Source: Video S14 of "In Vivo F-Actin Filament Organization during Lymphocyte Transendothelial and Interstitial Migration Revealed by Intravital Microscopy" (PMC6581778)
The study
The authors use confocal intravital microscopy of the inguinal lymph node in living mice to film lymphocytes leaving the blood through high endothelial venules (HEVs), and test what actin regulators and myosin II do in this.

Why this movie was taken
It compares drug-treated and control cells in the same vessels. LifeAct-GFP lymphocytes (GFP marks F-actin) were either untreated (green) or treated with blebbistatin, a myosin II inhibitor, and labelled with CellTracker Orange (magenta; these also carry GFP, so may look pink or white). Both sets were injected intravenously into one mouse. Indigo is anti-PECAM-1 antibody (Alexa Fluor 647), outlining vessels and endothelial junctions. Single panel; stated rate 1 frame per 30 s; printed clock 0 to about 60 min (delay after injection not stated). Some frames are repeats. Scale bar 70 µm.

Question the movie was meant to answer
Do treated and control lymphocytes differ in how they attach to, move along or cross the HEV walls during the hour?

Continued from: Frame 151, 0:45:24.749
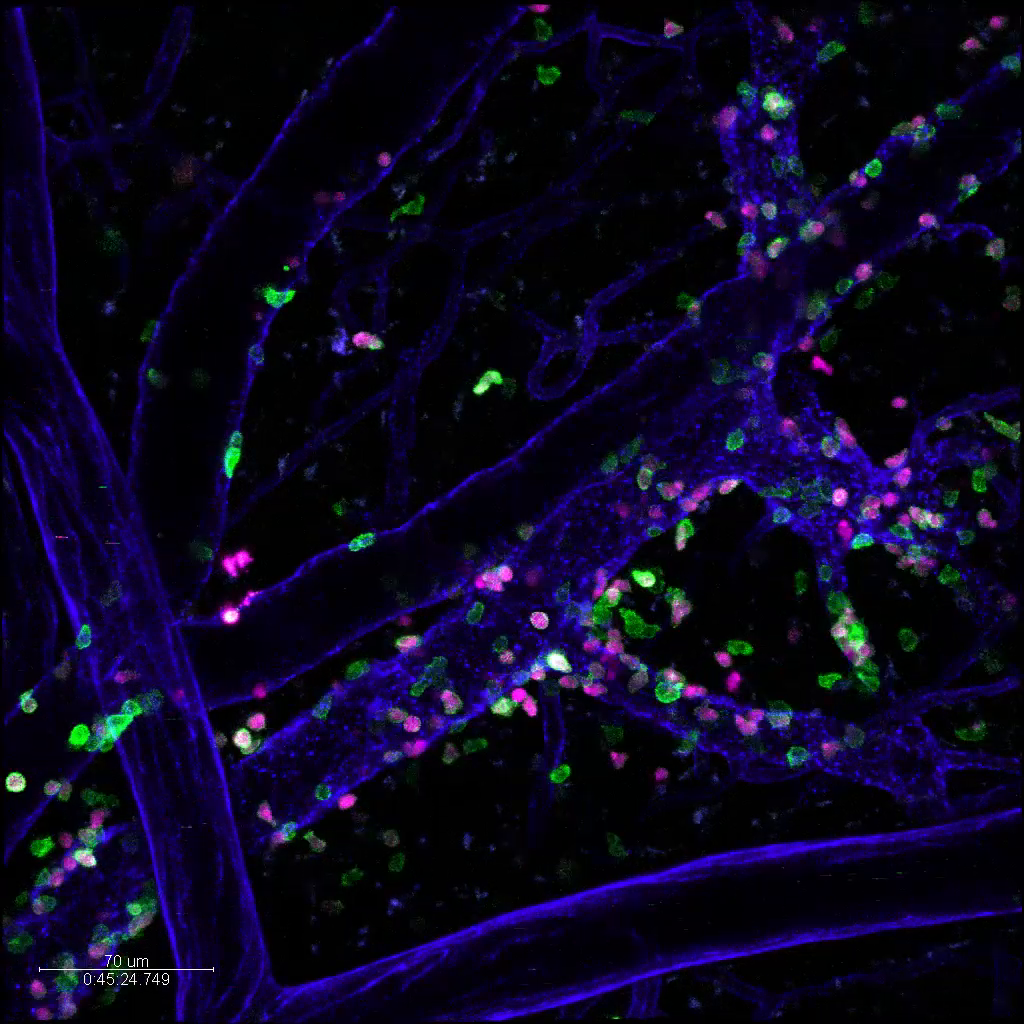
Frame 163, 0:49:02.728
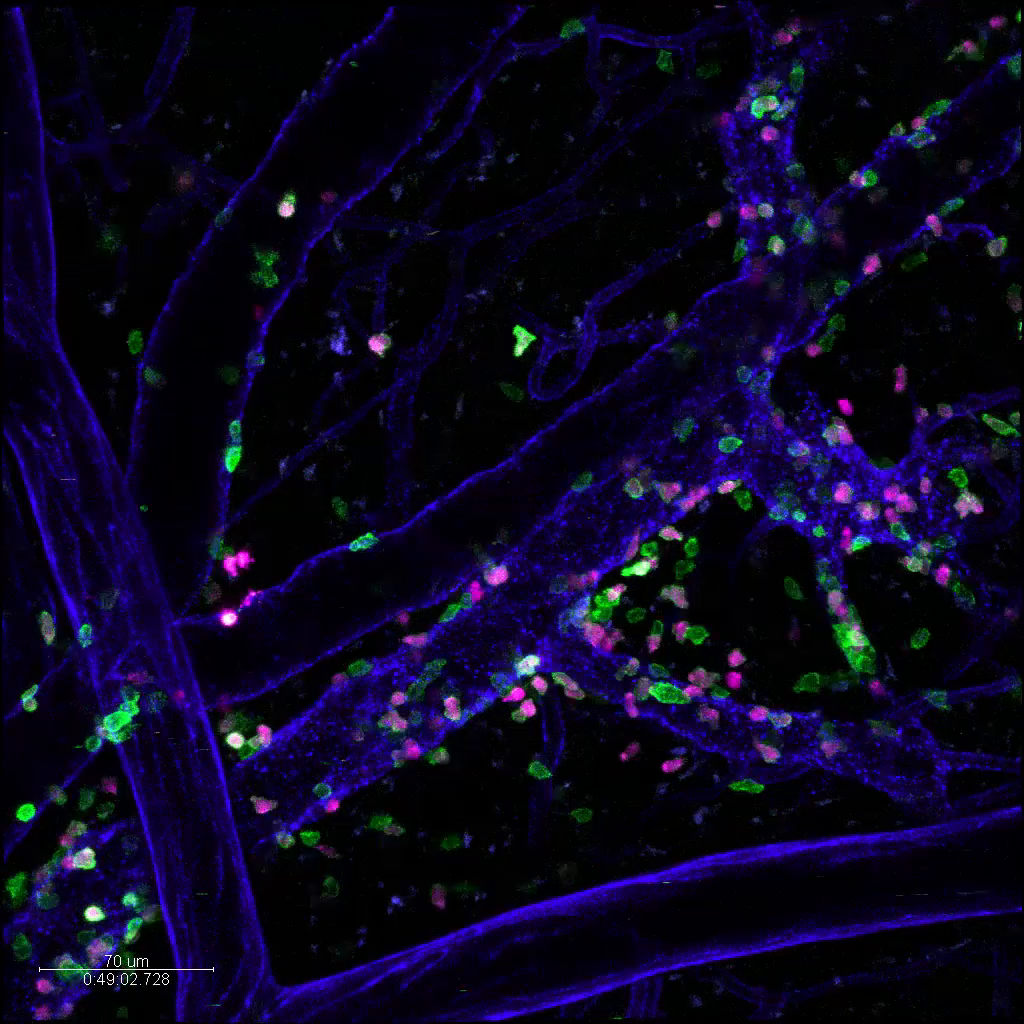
The vessels are passing lymphocytes through successive adhesion stages, and arrest looks achievable with the drug. In the upper smooth-walled vessel, a double-labelled, probably treated, cell appears, is found about 50 µm away 36 seconds later, then stays for over a minute, consistent with rolling that becomes integrin arrest. On the trunk, one of the two newly arrived double-labelled cells is gone within 36 seconds, but the other stays for the whole interval, creeping about 9 µm along the wall. Arrest is not always permanent: the control cell I called firmly attached leaves the smooth vessel's edge, shifts about 11 µm and becomes dimmer and lobed, perhaps crawling.

Several control cells now sit in the loop tissue just outside the trunk wall, including one at the apex, suggesting recent exit. The same treated cells in the neighbouring row have hardly moved, so delayed crossing or over-firm adhesion remains plausible for them. A control cell on the lower branch flattens without advancing, so holding still is not unique to treatment.

Outside the upper branch, a treated cell migrates steadily for about 19 µm (5 µm/min), so any defect would be more selective than general motility loss.

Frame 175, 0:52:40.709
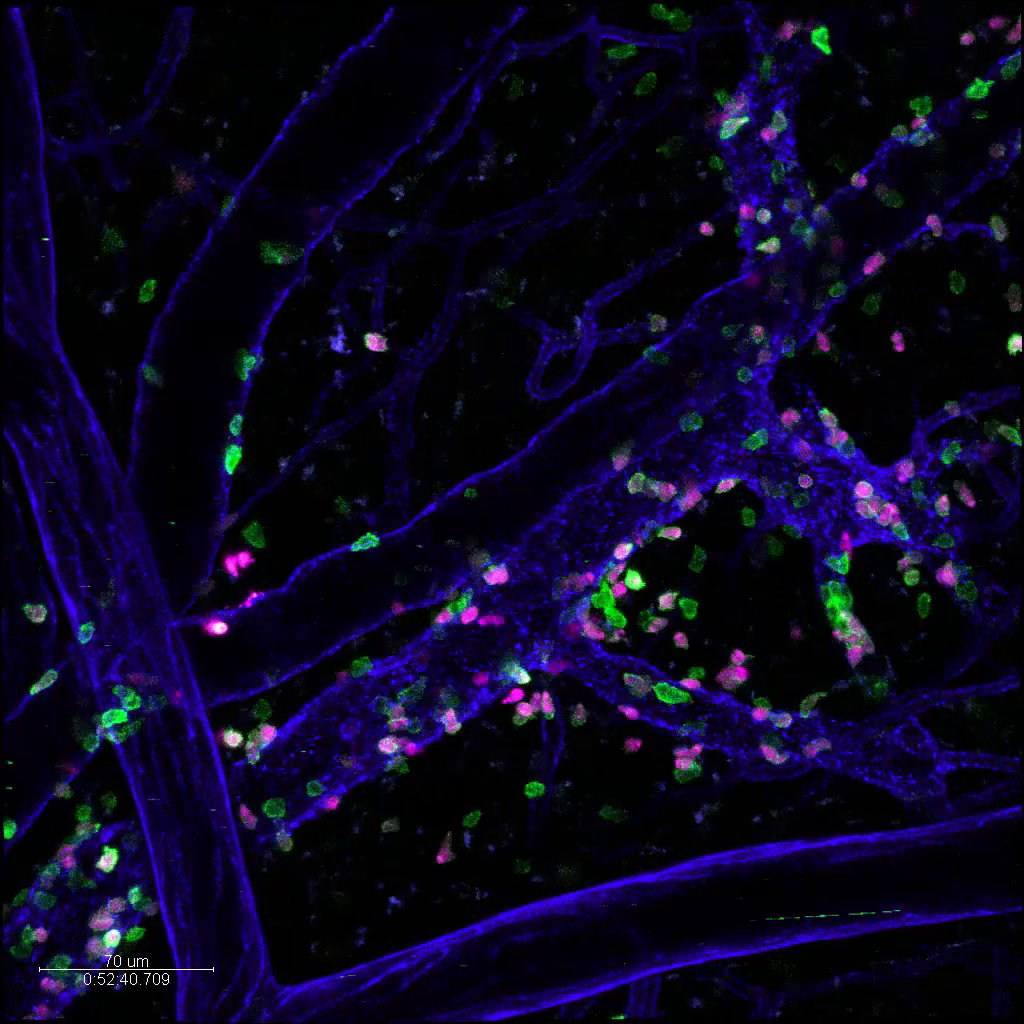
Firm-looking attachment by a treated cell turns out to be reversible. The double-labelled cell that had stopped in the upper smooth-walled vessel holds until about 50:15, then is replaced by a row of discs running about 60 µm or more along the wall. A shorter row lies farther down the same wall at 51:09, and it is gone by 51:28. This probably records its release and rolling, so my earlier reading of lasting integrin arrest was too strong. Flow may have broken bonds outside the HEVs, and control cells have also let go, so the drug need not be responsible. Two control cells nearby stay fixed. On the trunk, by contrast, the double-labelled cell that arrived about six minutes earlier is still attached at 51:28.

In the loop tissue, one control cell migrates steadily about 17 µm toward the apex (5 µm/min), and another shifts about 7 µm inward from the wall, supporting recent exit. Treated neighbours and the wall-side row mostly stay put, keeping delayed exit plausible. Yet outside the upper branch, a treated cell advances about 15 µm, mostly in one burst, and compacts, so its rear can still follow.

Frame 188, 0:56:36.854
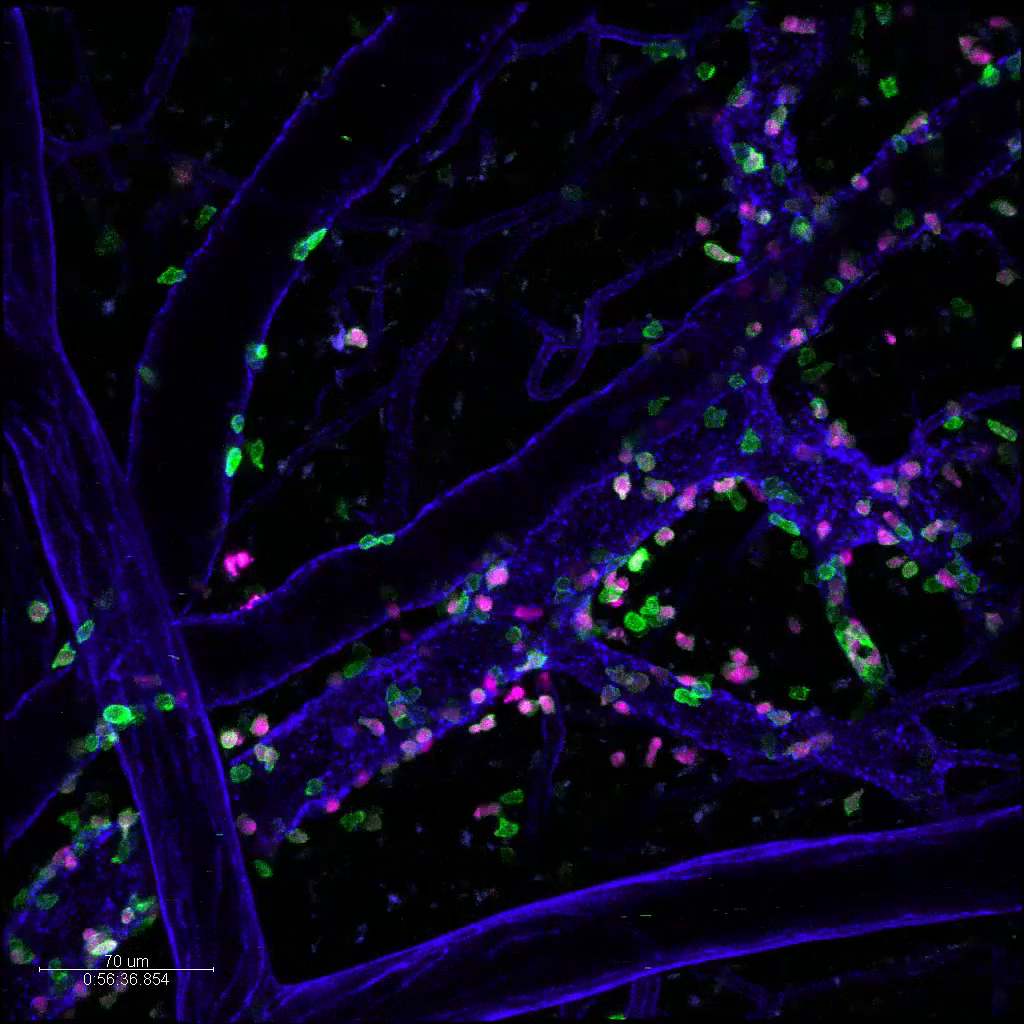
The lower HEV branch shows a striking crossing of its outline, but not a clear exit. A GFP-bright cell that had just crawled along the loop-facing edge, lying slightly outside it at 52:04, moves over the venule at 53:35, reaches the opposite PECAM-1 edge by about 55:00, and elongates into the tissue beyond. It covers roughly 43 µm (11 µm/min), speeding up after a slow start. Because it seems to come from one side's tissue edge and end in the other's, it may have crawled over the outside of the venule rather than left the blood. Its faint mixed signal leaves its treatment uncertain.

At the trunk junction, a control cell gradually separates from the wall-side cluster and moves about 10-13 µm into the loop, probably dispersing after exit. Nearby treated cells, both the wall-side row and the tissue cluster, again barely move, so delayed exit or dispersal stays plausible.

At the corner of the large vessel beside the trunk, a very bright double-labelled body that had held its site since the start slides about 15 µm along the vessel and is gone by 54:11. After more than 50 minutes of immobility it may have been a dying cell finally detached by flow. A control cell slides about 13 µm, flattens and brightens along a smooth wall, consistent with integrin-dependent spreading.

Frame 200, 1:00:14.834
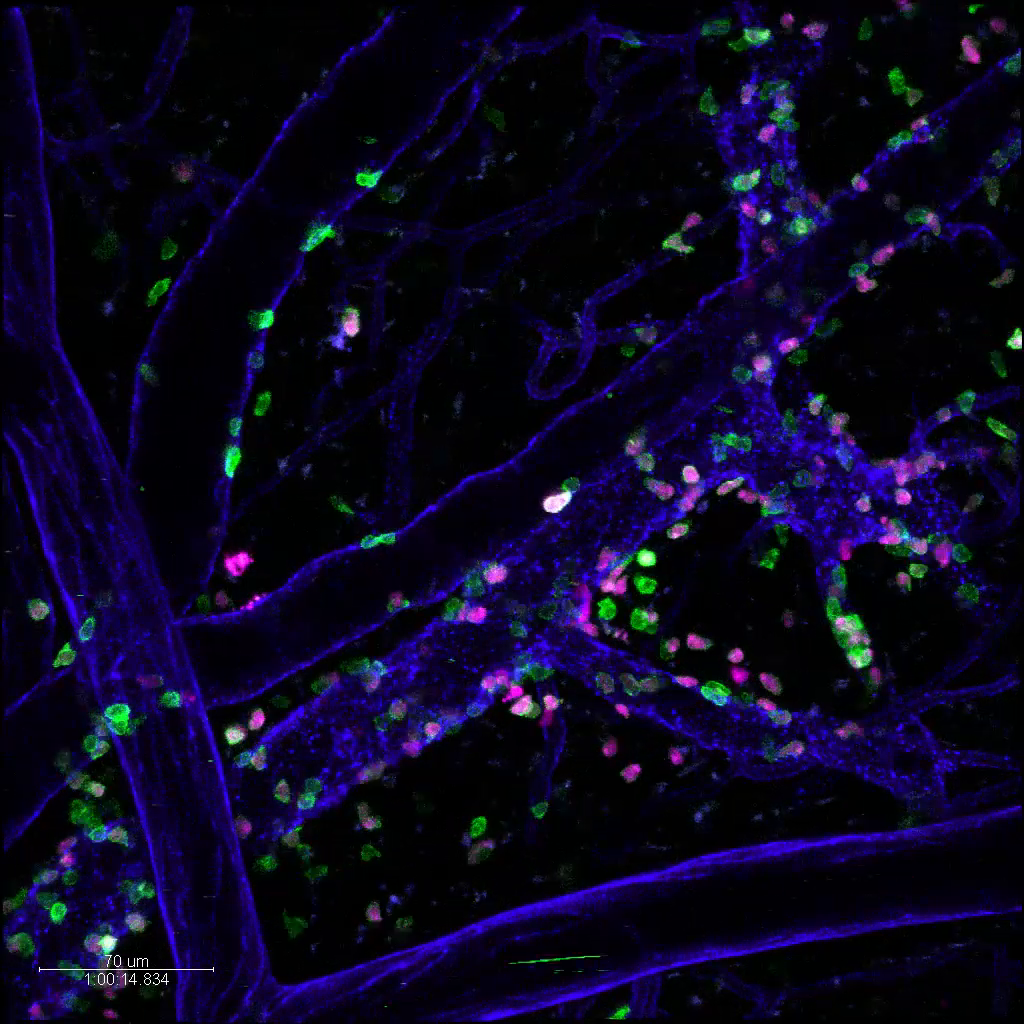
By the end of the hour, the vessels are still recruiting both populations. In the upper smooth-walled vessel, control discs spanning about 34 µm at 57:13 are followed by a cell that stays just beyond them for over two minutes, consistent with rolling then integrin arrest. Beside the trunk, a double-labelled, probably treated, cell newly attaches and creeps about 5 µm. The thin control streak in the large lower vessel is probably a cell in faster flow.

In the loop, the treated cluster loosens: one cell separates by about 12 µm, so these cells are slow rather than permanently stalled. A treated cell below the lower branch migrates about 14 µm (4 µm/min) as it becomes compact, so its rear follows. Meanwhile, several control cells beside the trunk wall mostly stay put, one rounding up.

Overall, attachment, rolling and migration persist with treatment. Two treated cells in the loop-facing row have now kept their spots to within about 3 µm for nearly half an hour, so turnover does not explain it. Over-firm adhesion or stalled crossing is plausible, but overlap in depth still prevents comparing crossing rates.

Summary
The high endothelial venules (HEVs) recruit lymphocytes through selectin-dependent rolling, integrin-dependent arrest, crawling and exit, a sequence known from other work. Actin drives protrusion, while myosin II helps retract the rear and move the nucleus through gaps (PMC3777879). Here both populations crowd the branching venules from 0:00 to 1:00:14, with roughly two treated cells per control on the trunk throughout. Treated cells attach, migrate in tissue and bend through capillaries at about 10-14 µm/min, perhaps helped by blood pressure. The best treated exit is on the lower branch at about 2-4 min: a cell goes from within the venule's outline, over the PECAM-1 edge and into the loop tissue. Other apparent crossings mislead. A treated cell enters the upper venule's outline from tissue at about 4-6 min and is back out by 12 min, and GFP-bright cells at 0-4 and 53-56 min cross the lower branch from edge to edge. They probably crawled over the outer wall. Rows of discs probably record rolling; two cells, one of each kind, travelled along a smooth-walled vessel at roughly 4 µm/s (28-30 min). Several attachments proved reversible.

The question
The movie answers it partly. Attachment to HEVs persists with treatment. Movement looks slower: automated tracks in the loop tissue give median speeds of about 3.3 µm/min for treated and 4.9 µm/min for control cells (37 and 38 tracks). Other tissue regions show a weaker or unclear difference, and dim cells may bias it. Two treated cells on the loop-facing trunk wall stay within about 3 µm from about 31-32 min to the end, so over-firm adhesion or stalled exit is plausible; myosin IIA-deficient naive T cells also accumulate on HEVs (PMC3777879). Yet a control cell holds on the lower branch for over 20 min. Any block is incomplete: a treated cell probably exits early, and the mix of cells in loop tissue shows no steady shift toward controls. Overlap in depth prevents counting crossings, and with unknown input ratio and an unconfirmed drug no myosin II effect is established.

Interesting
1. Control cells accumulate on the upper smooth-walled vessel (about four at 0:00, about nine at 1:00:14), and one stays at its site all hour; treated cells hold there only for minutes. Myosin II may stabilize adhesion where ligands are sparse, or the endothelium may be becoming activated. Confidence: moderate for the accumulation, low for its cause, since fading dye could disguise treated cells. Test: swap dyes, add vehicle-treated cells and block LFA-1.

2. A mixed cluster occupies the same end of the venule facing the trunk across the loop all hour. It could be an exit hotspot, as described in other HEVs (PMC9715433), or a dead end. Confidence: moderate that the site persists, low for its function. Test: track photoconverted cells in 3D and stain for chemokines.

3. A CellTracker-bright cell crosses the upper venule's outline inward, outward, inward and, probably, outward again within about 32 min. It may be patrolling the perivascular channel between endothelium and reticular sheath. Confidence: high for the first return, moderate for the rest, low for the channel. Test: 3D tracking with the sheath labelled.

4. Bright CellTracker-rich bodies near a smooth-walled vessel barely move; one slides away and is gone by 54:11 after more than 50 min. They may be dying treated cells, some held by phagocytes. Confidence: low. Test: macrophage and annexin V labelling.

